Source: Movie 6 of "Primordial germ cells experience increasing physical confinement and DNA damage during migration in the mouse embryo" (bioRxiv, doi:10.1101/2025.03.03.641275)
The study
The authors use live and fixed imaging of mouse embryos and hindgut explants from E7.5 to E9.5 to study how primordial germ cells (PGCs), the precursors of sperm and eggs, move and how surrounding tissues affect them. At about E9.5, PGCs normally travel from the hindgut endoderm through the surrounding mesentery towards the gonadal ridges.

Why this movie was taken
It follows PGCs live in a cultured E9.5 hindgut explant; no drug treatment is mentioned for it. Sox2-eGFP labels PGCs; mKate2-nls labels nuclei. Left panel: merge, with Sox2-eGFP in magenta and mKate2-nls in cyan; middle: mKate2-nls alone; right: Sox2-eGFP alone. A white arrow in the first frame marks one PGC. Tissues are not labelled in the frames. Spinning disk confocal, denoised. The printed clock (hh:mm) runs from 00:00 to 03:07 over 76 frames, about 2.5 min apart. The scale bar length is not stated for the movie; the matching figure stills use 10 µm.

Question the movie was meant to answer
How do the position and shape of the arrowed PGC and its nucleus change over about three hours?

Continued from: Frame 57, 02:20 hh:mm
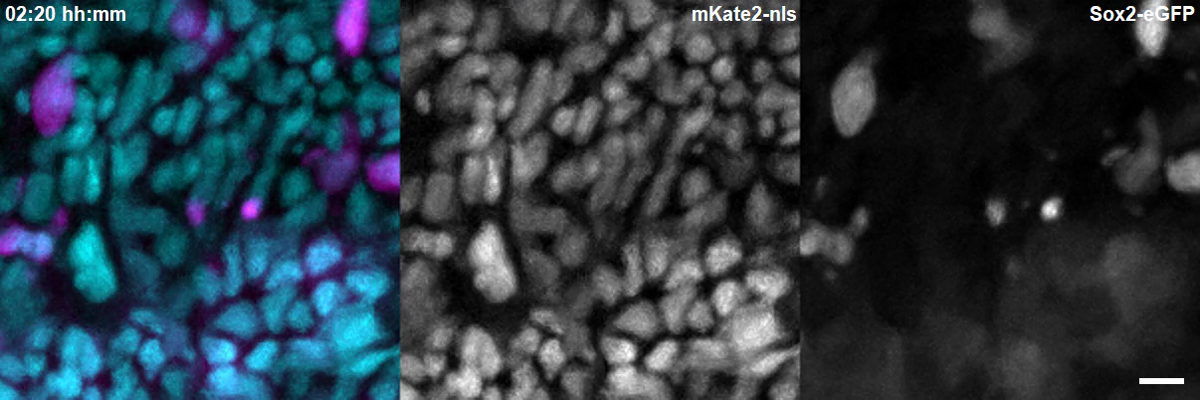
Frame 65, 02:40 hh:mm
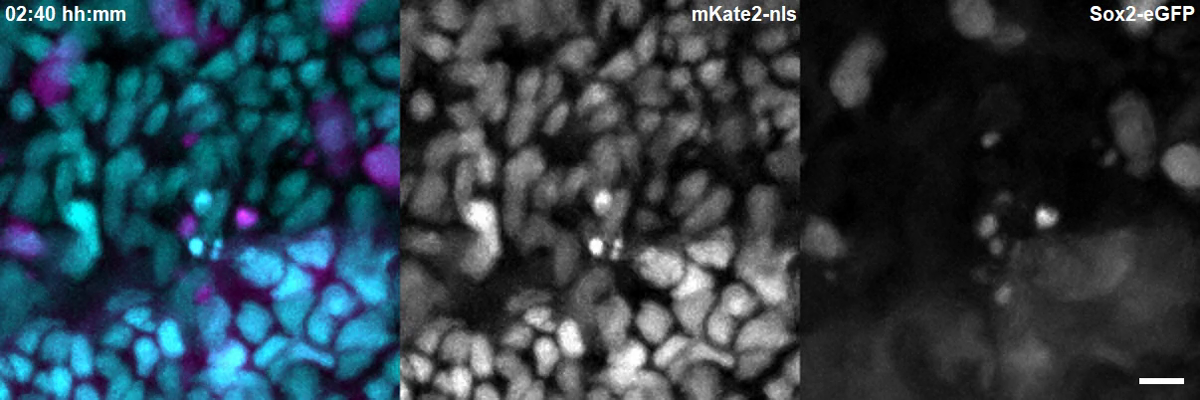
Cell death now looks the best explanation for the arrowed PGC's remnant. Beside its lobes, faint mKate2 condenses or comes into view as a small, very bright body by 02:30, divides into two or three beads by 02:32, and lies as several separate rounded bodies by 02:37. Nearby somatic nuclei change little from 02:30 to 02:32, so that first splitting is probably real and resembles apoptotic chromatin collapse and nuclear fragmentation. Their later scatter coincides with a focal shift. Some of these bodies overlap weak Sox2-eGFP spots, whereas an equally bright columnar nucleus does not, suggesting PGC origin over simple bleed-through. They could be the arrowed PGC's missing nucleus, making my anucleate-remnant alternative less likely, but a dying neighbour or engulfed debris remains possible. The cause, mechanical rupture or another route to death, is not reported by these markers. The fainter original lobe again fades and returns, probably through focus.

The smooth oval PGC beyond the crowded nuclei stays intact and travels: its centre advances about half a scale bar between 02:20 and 02:40, away from the PGC it left behind, while nearby somatic nuclei drift little in that direction. It develops a waist by 02:37, perhaps renewed contraction or squeezing between somatic cells.

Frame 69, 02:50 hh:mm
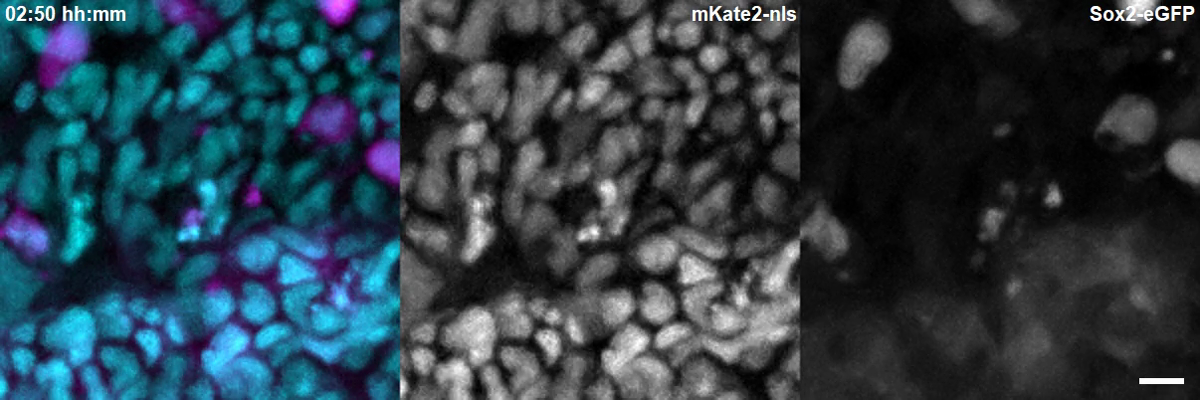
The dying cell's debris is still being rearranged, and nothing in it recovers a cell shape. The condensed mKate2 bodies stay rounded until 02:47, while the fainter Sox2-eGFP lobe comes to abut one of them. By 02:50 that body has become a short, knobbed bar overlapping the lobe, which strengthens a shared PGC origin or joint uptake by one neighbour. The pieces crowd around a dim, elongated somatic nucleus; its cell may be engulfing them, as non-professional phagocytes do in other embryos, but no membrane marker shows this. The brighter original lobe, steady until 02:47, is smaller, dimmer and irregular at 02:50. That could be further breakdown or defocus, since one frame cannot separate them.

The waisted PGC smooths back into a plump teardrop, so its constriction was transient or belonged to another plane. Another PGC near the brightest remaining one rounds up and shows a dark hollow at its edge, perhaps a vacuole or an indenting neighbour. Broad somatic nuclear changes by 02:45 make both shape changes uncertain.

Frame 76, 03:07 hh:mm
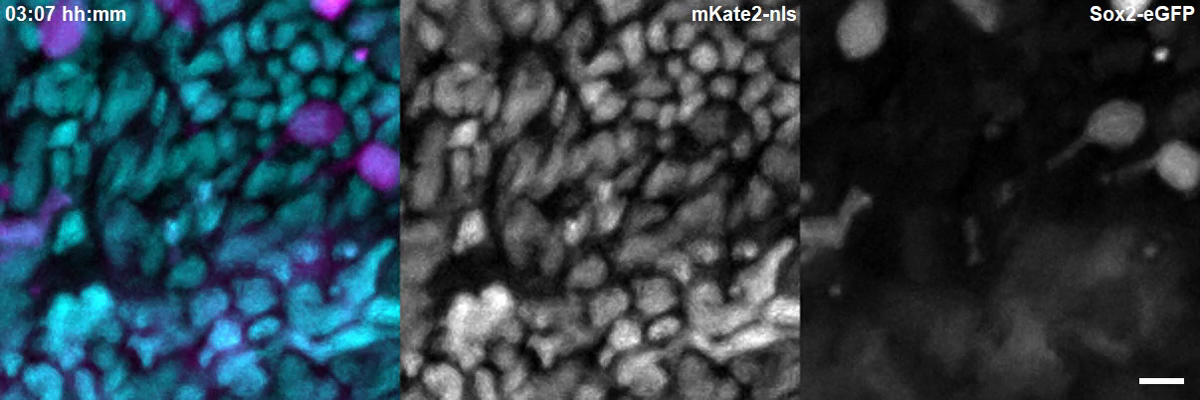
The arrowed PGC ends as scattered debris, while intact PGCs resume probing. Its brighter Sox2-eGFP lobe disappears by 02:52, too abruptly to tell engulfment from loss of focus. The remaining spots fade into a thin, knobbed strand by 03:07, and the condensed mKate2 bodies regroup into about three, then dim. Much of that dimming follows a focal shift at 03:02, so degradation is only a guess. No cell shape returns, which supports death. Its own nucleus could be followed only to about 00:40, when it lengthened and then rounded as the cell left the crowded nuclei, so whether squeezing damaged it before the cell broke up stays untested.

The hollow-edged PGC rounds up smoothly, making a vacuole less likely, then sends out a tapered process that lengthens stepwise to about one scale bar from 03:02 to 03:07, while somatic nuclei hold steady. The PGC beside it thickens a parallel process by 03:00, which thins later. Both lack obvious mKate2, so cytoplasm leads and nuclei stay behind; the shared direction suggests a common cue or path. Next to the bright columnar nucleus, another PGC turns ragged, then extends a fork-tipped arm.

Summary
Mouse PGCs migrate by pushing cytoplasm-filled processes between somatic cells, then either emptying their bodies into them or withdrawing them. From 00:00 to 00:25 PGCs at the probable epithelium-mesenchyme border reshape their processes while their bodies hold place. Between 00:25 and 00:40 the arrowed PGC draws its rear and nucleus forward past the somatic nuclei by about three quarters of a scale bar, probably leaving the epithelium; the tissue slides meanwhile, so this is hidden unless position is judged against neighbours. It reaches farther into the dimmer tissue by 00:57, then breaks up: lobes separate from 01:05 to 01:07, the remnant becomes a dumbbell by 01:32, and only debris remains by 03:07. Condensed mKate2 bodies from 02:30 suggest cell death, though their origin is unproven. A large PGC in the dimmer tissue also fragments or leaves the plane by 01:05. Two others travel intact: one repolarises and moves its rear about one scale bar by 01:50, and another beyond the crowded nuclei moves a similar distance between 02:02 and 02:40. The failure was therefore not universal. Repeated focal shifts make some retractions, disappearances and identities uncertain.

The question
The movie answers this well for the first 40 minutes and for cell shape throughout. Relative to tissue, the arrowed PGC's rear advances more than three quarters of a scale bar from 00:25 to 00:40, then makes no further net progress. Its shape changes from teardrop (00:00) to rod (00:25), to a compact cell with its bulk forward (00:35 to 00:40), then a beaded extension (00:57). It breaks into lobes by 01:07, forms a knobbed remnant (01:25) and two small bodies (02:02), and leaves a faint strand (03:07) whose link to the original cell is uncertain. Its dim nucleus starts as an oval about twice as long as wide in the rounded rear, becomes nearly three times as long as wide by 00:25 to 00:32, then rounds up in the forward half at 00:35. After about 00:40 it cannot be separated from overlapping nuclei, so nuclear rupture before fragmentation cannot be judged.

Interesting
First, the arrowed PGC breaks up within about half an hour of leaving the crowded nuclei, and it is not the only one affected: the large PGC in the dimmer tissue breaks into lobes, and Sox2-eGFP pieces lie where border PGCs had been. Mechanical rupture in tight gaps, programmed death or phototoxicity could each do this; confidence is high for fragmentation of the arrowed cell, moderate for the other, low for cause. Loosening or tightening the matrix, with a caspase reporter and cleaved caspase-3 staining of unimaged embryos, would separate these.

Second, in two PGCs cytoplasm leads and the nucleus follows: the arrowed cell from 00:25 to 00:40 and the repolarising cell from 01:32 to 01:50. Rear contraction may push the nucleus through; confidence is moderate. A PGC-specific nuclear-envelope label, with acute myosin II inhibition, would test this.

Third, two neighbouring PGCs extend roughly parallel processes at 03:07, pointing back toward the border, whereas early processes pointed into the dimmer tissue. A changed cue, altered tissue path or culture effect could redirect them; confidence is low with two cells. Three-dimensional tracking relative to tissue boundaries, with local CXCL12 or Kit ligand perturbation, would test this.

